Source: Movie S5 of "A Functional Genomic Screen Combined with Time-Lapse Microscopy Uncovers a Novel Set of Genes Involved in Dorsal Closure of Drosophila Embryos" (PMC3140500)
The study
The authors inject double-stranded RNA into Drosophila embryos to silence genes one by one and film dorsal closure, the stage when two epithelial sheets move towards the dorsal midline and meet. They then study one gene, pebble (pbl), in more detail. It encodes a guanine nucleotide exchange factor, a regulator of Rho family GTPases.

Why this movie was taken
The amnioserosa is the tissue next to the migrating epithelium and is one of the sources of force in closure, so pbl function was examined there. Left panel: wild-type control embryo. Right panel: embryo homozygous for pbl3, a strong hypomorphic (reduced-function) allele. Both express arm:GFP (white), which outlines the cells. Live confocal imaging; the clock in the right panel runs from 0 to 1920 s over 97 frames, which works out at about 20 s per frame. Scale bars 10 µm.

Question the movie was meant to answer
How do the outlines and apical surface areas of individual amnioserosa cells behave over time, and is there any difference between the wild-type and the pbl mutant embryo?

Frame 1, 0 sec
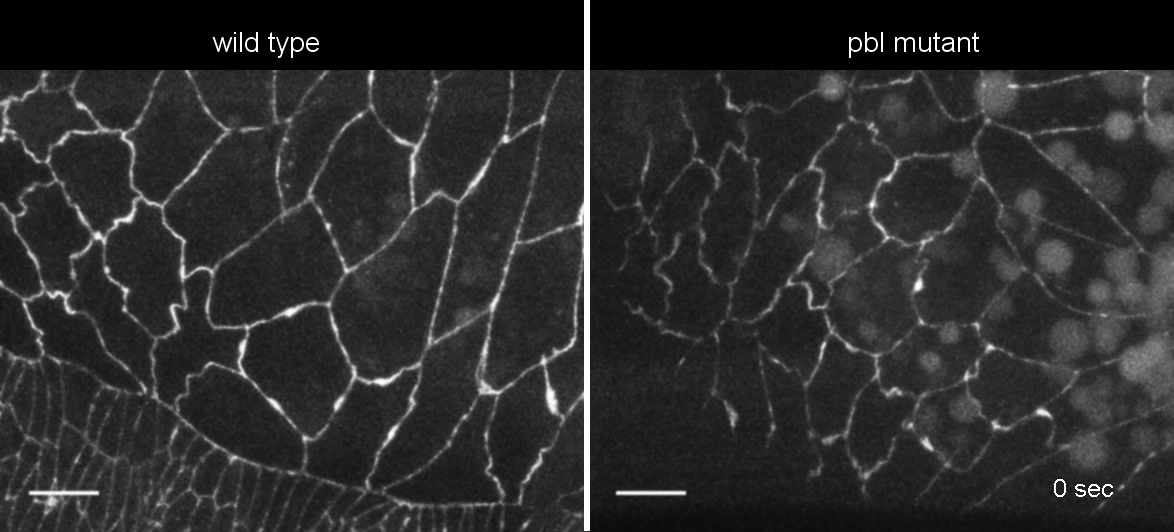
The amnioserosa is a single layer of large, flat cells filling the dorsal gap of the embryo, flanked by epidermis. Armadillo is the fly β-catenin, so arm:GFP marks the adherens junctions that join neighbours and outlines each cell's apical surface. In wild-type embryos, other work shows these cells pulsing: actomyosin in the apical cortex contracts and relaxes over a few minutes, neighbours pull on one another through the junctions, and net shrinkage helps draw the epidermis dorsally. Rho1 promotes this contractility, and Pebble is a GEF best known for activating Rho1 in cytokinesis. Amnioserosa cells no longer divide, so the mutant tests whether Pebble also acts in their mechanics.

In the wild type, the amnioserosa is still broad and meets a row of narrow, dorsoventrally stretched epidermal cells, so closure is unfinished. Some junctions are straight, suggesting tension, while others are wavy, suggesting slack between neighbours in different contractile states. The mutant sheet is also continuous, with both straight and strongly folded junctions, so loss of Pebble function has not abolished adhesion. Round bodies among its outlines are probably autofluorescent yolk beneath the thin cells; the epidermal border is not clearly resolved. One frame cannot reveal whether either tissue is pulsing.

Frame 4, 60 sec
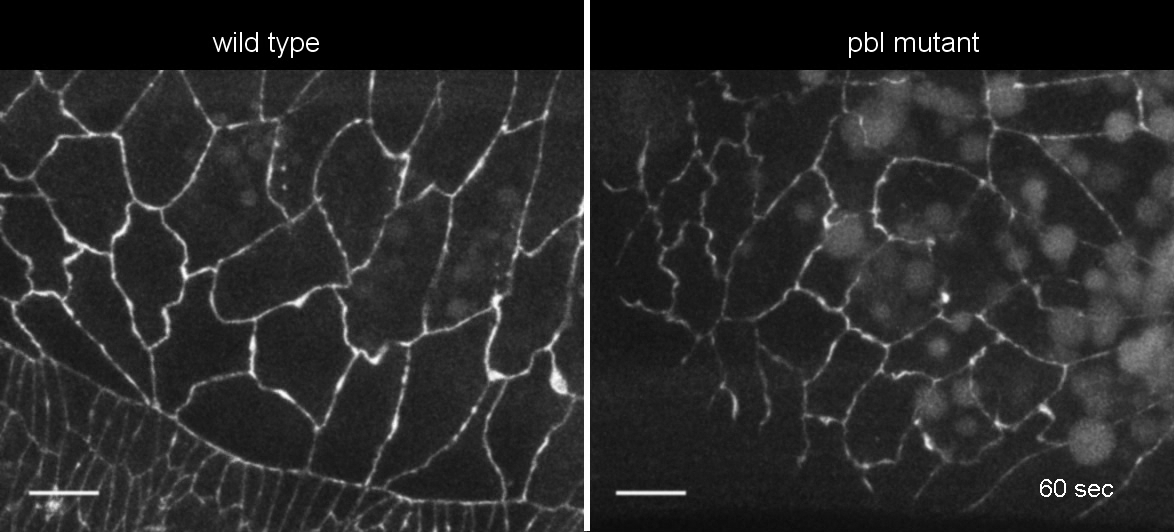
Wild-type amnioserosa cells are already changing their apical area out of step with one another, as expected of pulsatile contraction. One large central cell shortens as its ventral edge, the side facing the epidermis, draws inward. Its once smooth lateral and ventral junctions buckle, mostly between 20 and 40 s. The cells bordering that edge widen into the space, while a cell farther from the epidermis at the other end of the field expands and its wavy outline smooths. Actomyosin in the shrinking cell is probably pulling through shared junctions, which crumple because their length shortens more slowly than the apex. Myosin is not labelled, so contraction could also be partly passive.

The mutant sheet is not static: one central cell rounds as its border bows outward, and a nearby folded junction straightens, while the strongly folded cells at one end hardly change. A junction below the rounding cell fades, possibly by leaving the focal plane. The wild-type epidermal edge barely advances, and one minute cannot show whether either tissue cycles.

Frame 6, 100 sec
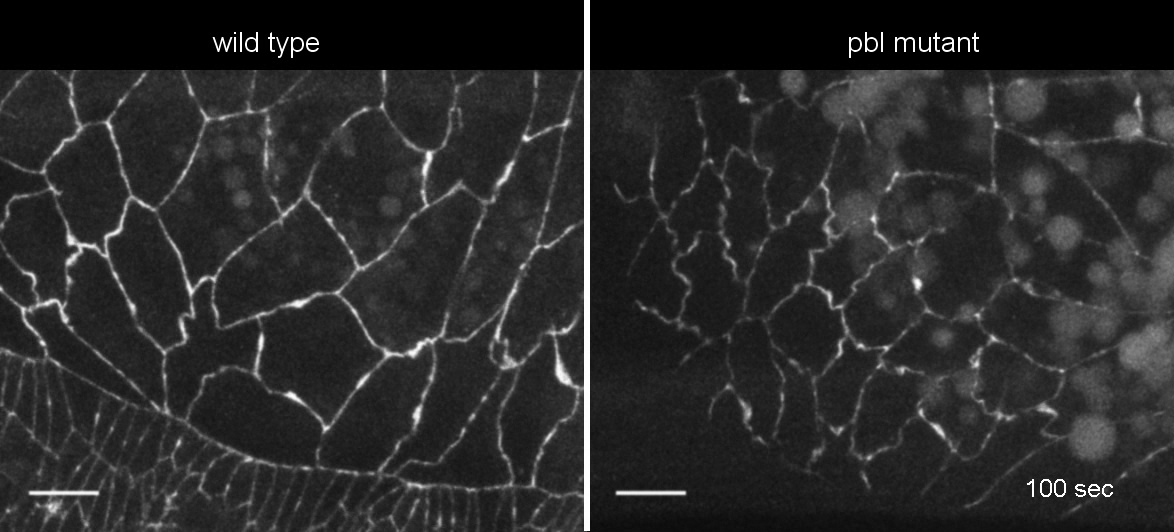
The wild-type central cell stops shrinking and partly re-expands, the first reversal seen here and what pulsing predicts. It lengthens as its corners pull apart, and its rounded ventral edge tightens into straighter sides. Its neighbour away from the epidermis also broadens: the wavy wall between them pulls straight, while the next cell along narrows. Area is thus passing between attached cells, probably as actomyosin relaxes in some and contracts in others. Buckling has not been lost but relocated. The expanding neighbour keeps a short, crumpled ventral junction, and farther along a junction opens into a small loop, perhaps a folded or tilted interface.

The mutant cells also deform within this interval. The cell that had rounded flattens, and a bright junctional spot beneath it shifts by several micrometres, as the cell on one side narrows and that on the other widens. Reduced Pebble therefore does not freeze the tissue, although slight refocusing complicates area estimates. Its folded junctions at one end stay scalloped, suggesting persistent slack. Along part of its length, the wild-type epidermal edge is drawn about 2 µm dorsally beneath two cells that are losing area, while elsewhere it hardly moves.

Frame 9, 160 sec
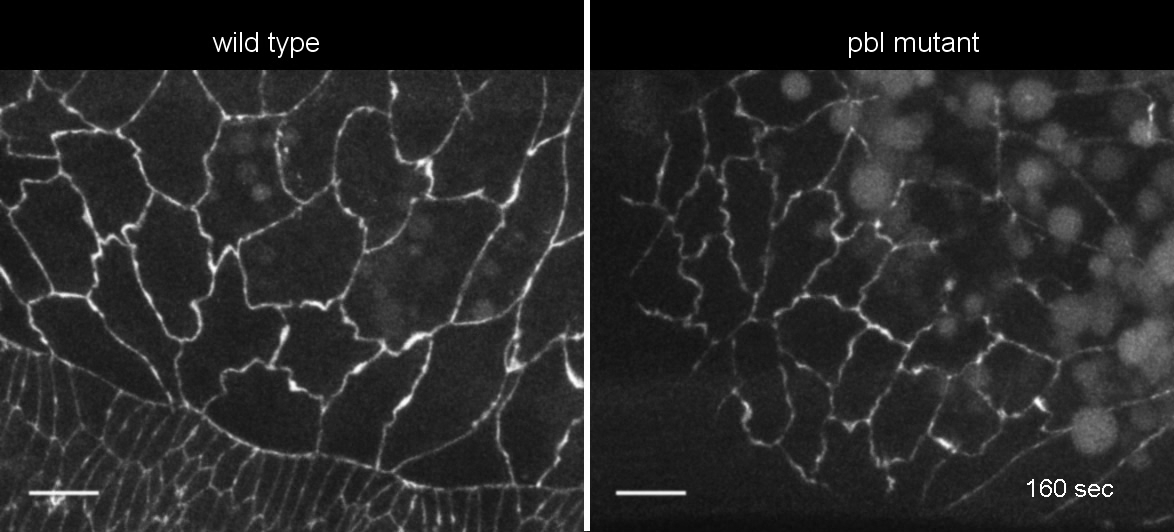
Contraction now moves to other wild-type cells, supporting asynchronous pulsing rather than steady shrinkage. A polygonal cell one row in from the epidermis, broad and straight-sided at 100 s, loses apical area. Its dorsal and ventral junctions crumple, mainly after 120 s and most sharply between 140 and 160 s. The narrow, necked cell beside it widens, and the zigzag junction on that cell's far side is drawn out into a smooth, rounded lobe. Farther dorsally, another cell narrows as its straight wall turns wavy. Junctions therefore buckle and smooth within about a minute, so waviness probably records a cell's momentary contractile state, with actomyosin shortening the apex faster than junctional membrane can be removed.

The wild-type epidermal edge moves about 2 µm dorsally beneath the polygonal cell and the epidermis-bordering cell under it, which also shrinks. Dorsal amnioserosa does not shift the same way, so this is probably a local pull rather than whole-field drift.

Mutant cells also reshape: one ventral junction straightens while a dorsal one curls. Their displacements look smaller, but the cells themselves are smaller (about 100 against 200 µm²), so the relative change need not be. The scalloped junctions at one end remain folded. Several central outlines fade, probably through focus drift, so area loss there is uncertain.

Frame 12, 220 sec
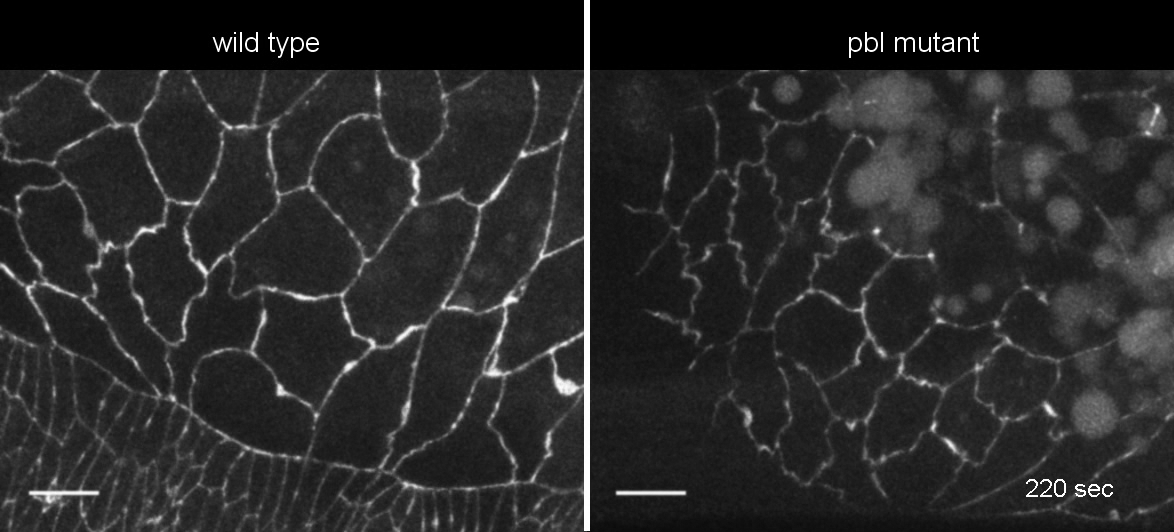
The wild-type polygonal cell that contracted by 160 s is smallest at about 180 s and then re-expands, recovering most of its area by 240 s or so: a contraction-relaxation cycle of about two minutes. Its crumpled dorsal junction is pulled nearly straight and its ventral one becomes a smooth arch, so the folded junction length was held in reserve and drawn out again. The cell beneath it, against the epidermis, also rounds and widens, squeezing the necked cell between neighbours. Contraction has passed to the elongated cell with the smooth lobe, which shortens and wrinkles while its dorsal neighbour broadens. Relaxing actomyosin probably lets some apices stretch as others contract. The small junctional loop persists, so it does not follow this fast cycle. The epidermal edge roughly holds its new position.

In the mutant, a central cell widens and its curled dorsal junction smooths as the cell ventral to it loses about a fifth of its apical area. Mutant cells thus also trade area on this timescale. Neighbouring outlines reappear, supporting focus drift over junction loss. The cells at one end stay scalloped.

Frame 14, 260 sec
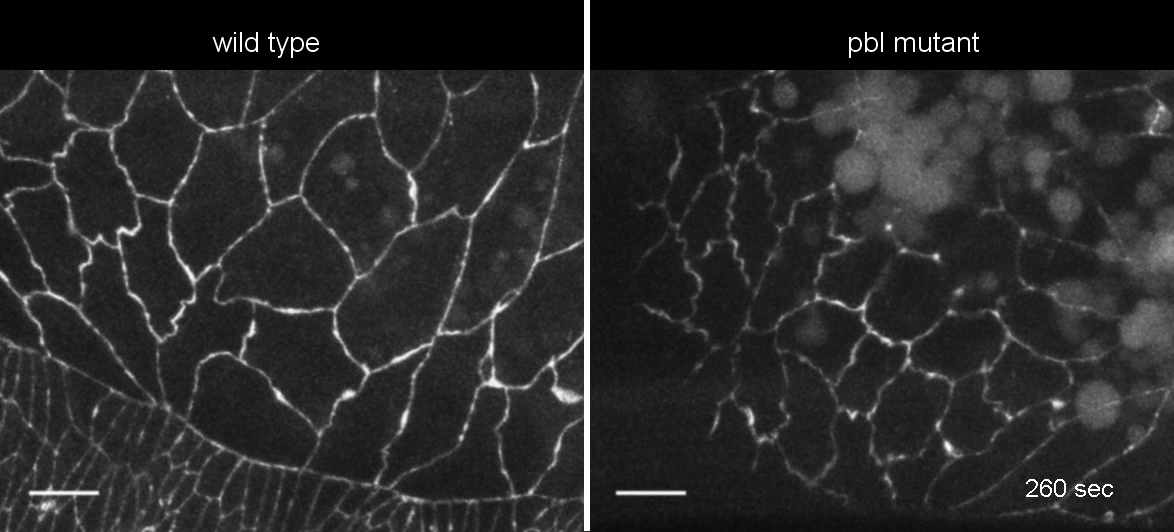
Contraction has spread dorsally in the wild type: the cell that broadened at 220 s while its wrinkled neighbour contracted now loses about a quarter of its apical area. Its smooth far walls crumple, mostly after 240 s. The next dorsal cell dips and recovers within 40 s, and the cell beyond that widens by about a quarter. This turn-taking fits pulses in which a contracting cell stretches less tense neighbours, and the stretch may help trigger their next contraction, though one sequence cannot prove that. The wrinkled cell is not yet regaining area: parts of its sides smooth while its ventral end stays folded.

The epidermal edge slips about 2 µm ventrally along most of its length, back close to where it began. The polygonal cell and the cell beneath it have re-expanded, so the earlier advance looks like a reversible pull, though some whole-field drift is probably included.

Mutant cells change more modestly. A kinked junction in the central group straightens by 240 s, while the wall of a cell just ventral to it folds. The cells at one end remain scalloped. Dorsally, yolk bodies shift beneath the sheet as some outlines fade and one reappears, so focus or yolk movement is more likely than junction remodelling.

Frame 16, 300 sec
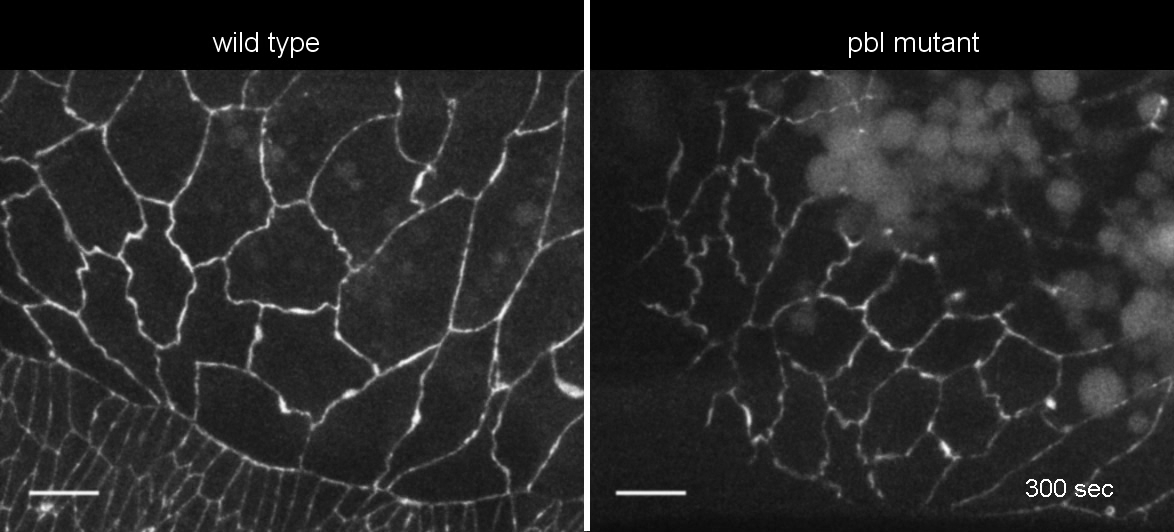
The wild-type dorsal cell that was crumpled at 260 s springs back. Its folded walls are drawn almost straight by 300 s as it regains apical area, so this relaxation takes well under a minute. The narrower neighbour ventral to it smooths at its ventral end but is squeezed at its dorsal end. Contraction probably moves on to the large central cell, whose long dorsal-lateral wall shortens and turns wavy. The cell beneath that one broadens: its short ventral junction, crumpled since 100 s, is pulled straight, so that crumpling was stored slack, not a fixed defect. The cell against the epidermis flattens and kinks at the shared wall, consistent with tension being traded between neighbours. The epidermal edge again makes no clear advance.

In the mutant, a cell in the central-ventral group loses folds and becomes nearly hexagonal, while a dorsal junction becomes more oblique and wavy. Pebble loss thus leaves local deformation, but it need not be active pulsing. The scalloped end stays folded, and dorsal outlines flicker over yolk, making areas unreliable there.

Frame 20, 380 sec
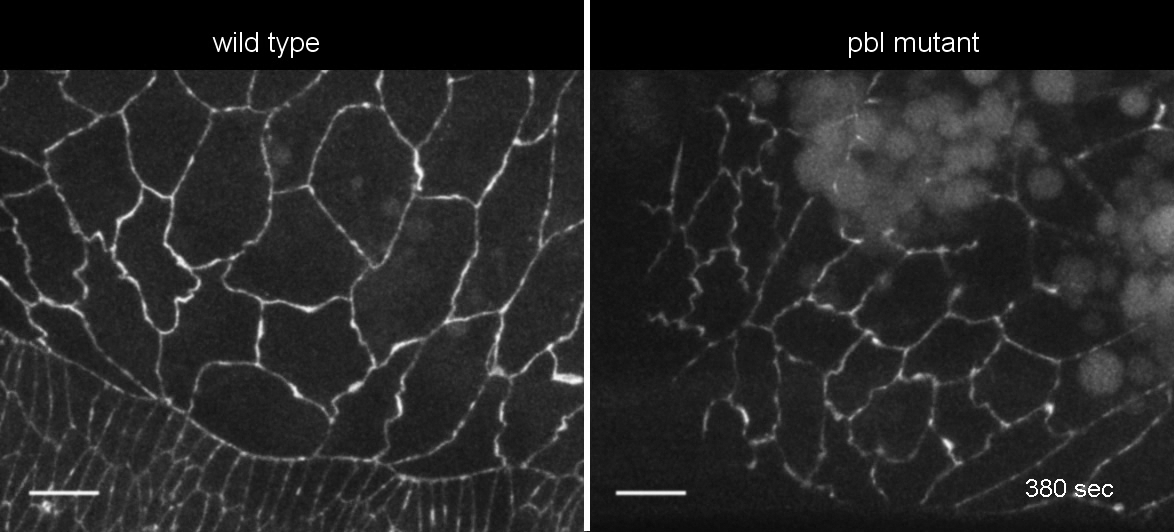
Wild-type cells now pulse in clear alternation. The wrinkled cell one row in from the epidermis relaxes by 340 s, widening as its sides are drawn straight, then contracts again by 380 s, its ventral-lateral wall crumpling. Its dorsal neighbour does nearly the reverse: it shrinks and wrinkles until 340 s, then re-expands. Another dorsal neighbour broadens ventrally into a smooth lobe. Actomyosin probably contracts in one apex as it relaxes in the next. The large central cell's waviness, which I read as the start of a contraction, smooths by 320 s, so that was at most a brief pulse. One epidermis-bordering cell also rounds as the next narrows and folds.

The epidermal edge moves dorsally again, by up to about 4 µm beneath that narrowing cell and less elsewhere. It regains there the position it reached near 200 s and lost by 260 s, so the edge is being drawn up and let back rather than steadily advancing.

Mutant central cells change modestly in this interval: one cell rounds and a dorsal junction lengthens, while the end cells stay scalloped throughout. Any pulsing is weak here, although shifting yolk and focus still limit dorsal area estimates.

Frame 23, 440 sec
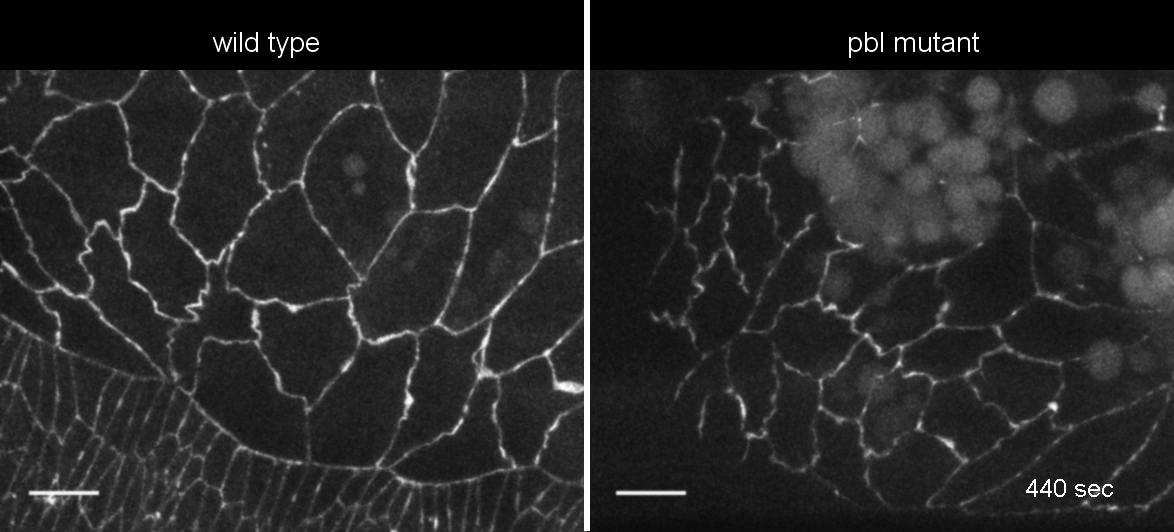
Wild-type contraction passes to the necked cell that touches the epidermis. Its dorsal end is pinched almost shut as its short dorsal junction shortens into a notch, while both side walls and the strip leading to the epidermis crumple, most sharply after 400 s. The wrinkled cell beside it broadens and its ventral lobe retracts; the dorsal neighbour on the opposite side stretches into the vacated space. The polygonal cell beside the neck also shrinks, with a folded lateral wall, whereas the epidermis-bordering cell that was narrow and folded at 380 s now widens substantially, reversing within a minute.

Where the necked cell attaches, the epidermal edge moves dorsally by about 3 µm; beneath the widening cell it does not advance and slips slightly. That contrast suggests local pulling by contracting apices, though the gain may yet slip back.

In the mutant, two adjoining central-ventral cells lose area. The more dorsal one narrows by about a fifth by 420 s and starts to recover, and its ventral partner shrinks by about a quarter from 400 to 440 s. Reduced Pebble has therefore not removed fast apical shrinkage. The end cells stay scalloped, and yolk and focus still obscure dorsal outlines.

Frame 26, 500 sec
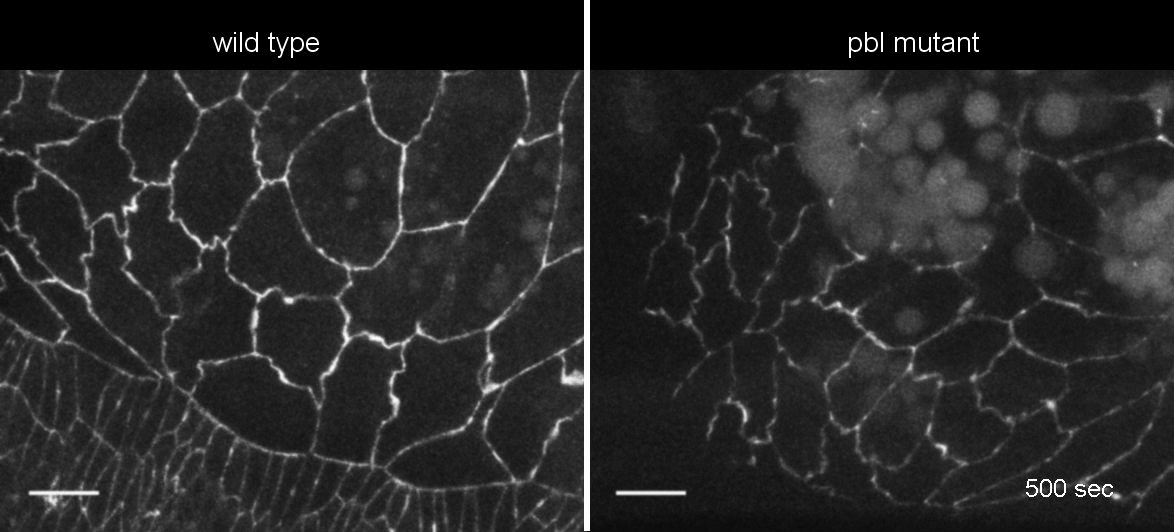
The wild-type necked cell relaxes and widens: its pinched dorsal end opens and its wrinkled neighbour yields space, completing another contraction-expansion cycle within about two minutes. The polygonal cell beside it stays contracted, narrowing further with folded ventral-lateral walls, and its ventral neighbour now also shrinks, its far wall crumpling while the cell beyond widens. Dorsal to them, a cell with a pointed ventral end swells into a smooth, rounded lobe and its wavy side wall is pulled straight. Farther along, another dorsal cell contracts and wrinkles. Contraction and relaxation are probably still alternating between coupled apices.

The epidermal edge roughly holds its earlier gain although the necked cell has relaxed. That weakens simple recoil; other cells, or the epidermal actin cable known from other work, may hold it.

In the mutant, both central-ventral cells that had shrunk now widen. The more dorsal one grows from about 70 µm² at 420 s to 110 µm² at 480 s, its folded walls drawn into a smooth oval, so it completes a contraction and recovery in about 100 s. These outlines stay sharp while yolk passes beneath, so focus does not explain the change. Most end cells remain folded, and one ventral junction among them appears more hooked.

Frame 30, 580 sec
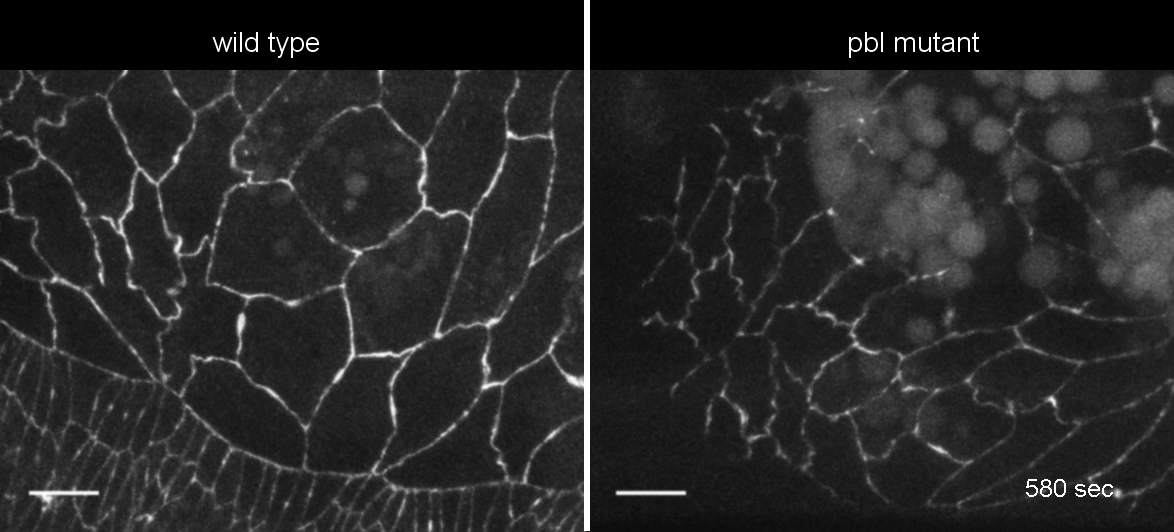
The contracted polygonal wild-type cell relaxes. Between about 520 and 580 s its area rises by nearly half, its dorsal corners pull apart and its folded ventral-lateral walls become straight, and the crumpled far wall of the epidermis-bordering cell beneath smooths too. The cell dorsal to it also expands, its corner pushing or being pulled toward the necked cell, which is squeezed again. Contraction has probably moved elsewhere: the wrinkled cell beside the neck smooths by 540 s, then narrows and crumples by 580 s. Farther dorsally, the cell next to the rounded lobe narrows as their shared wall kinks. Bright, thickened patches persist along walls that have straightened, so they may be compacted or tilted junction not yet drawn out.

The epidermal edge slips ventrally by up to about 2 µm beneath the relaxing cells. My earlier suggestion that its gain was held therefore looks premature.

The mutant central-ventral pair now trades area clearly. The more dorsal cell shrinks to about 63 µm² by 540 s while its ventral partner swells to 127 µm²; by 580 s they have reversed, at about 95 and 81 µm², and their walls buckle and smooth accordingly. Apical pulsing thus continues with reduced Pebble. Among the end cells the hooked junction partly unfolds, but most stay scalloped.

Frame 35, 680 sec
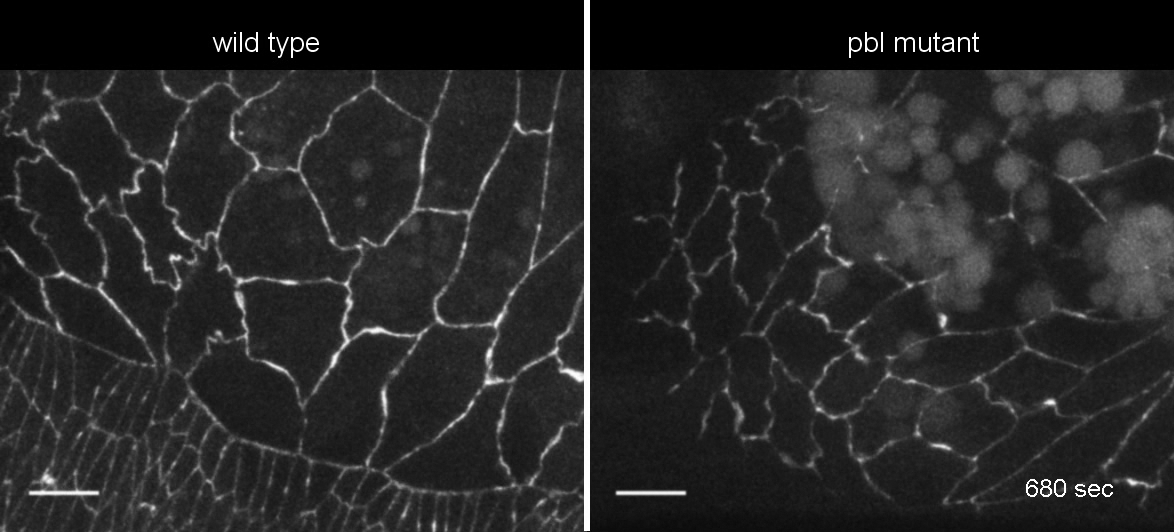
Wild-type contraction passes quickly through a group of neighbours. The wrinkled cell beside the neck relaxes until 640 s, broadening into a smooth ventral lobe, then crumples again by 680 s: a full cycle in about 100 s. The necked cell runs out of step with it, opening dorsally until 620 s and then pinching almost to a point with wrinkled sides by 660 s. The large cell dorsal to the polygonal one draws in its smooth lateral wall by 640 s, then partly re-expands. The polygonal cell shrinks at the same time and its lateral walls buckle; one is smoothing by 680 s. Adjacent apices can therefore contract together, so strict alternation is too simple, although shared pulling probably contributes. The epidermis-bordering cell beneath bulges dorsally into the space.

The epidermal edge regains about 2-3 µm below these cells, so its movement still looks like reversible pulling rather than secure closure.

In the mutant, the more dorsal cell of the central-ventral pair shrinks again by about a quarter by 640 s, while its partner widens by about a third by 660 s, so their exchange of area continues. Walls near the yolk tilt and curl where focus is uncertain, and the end cells stay scalloped.

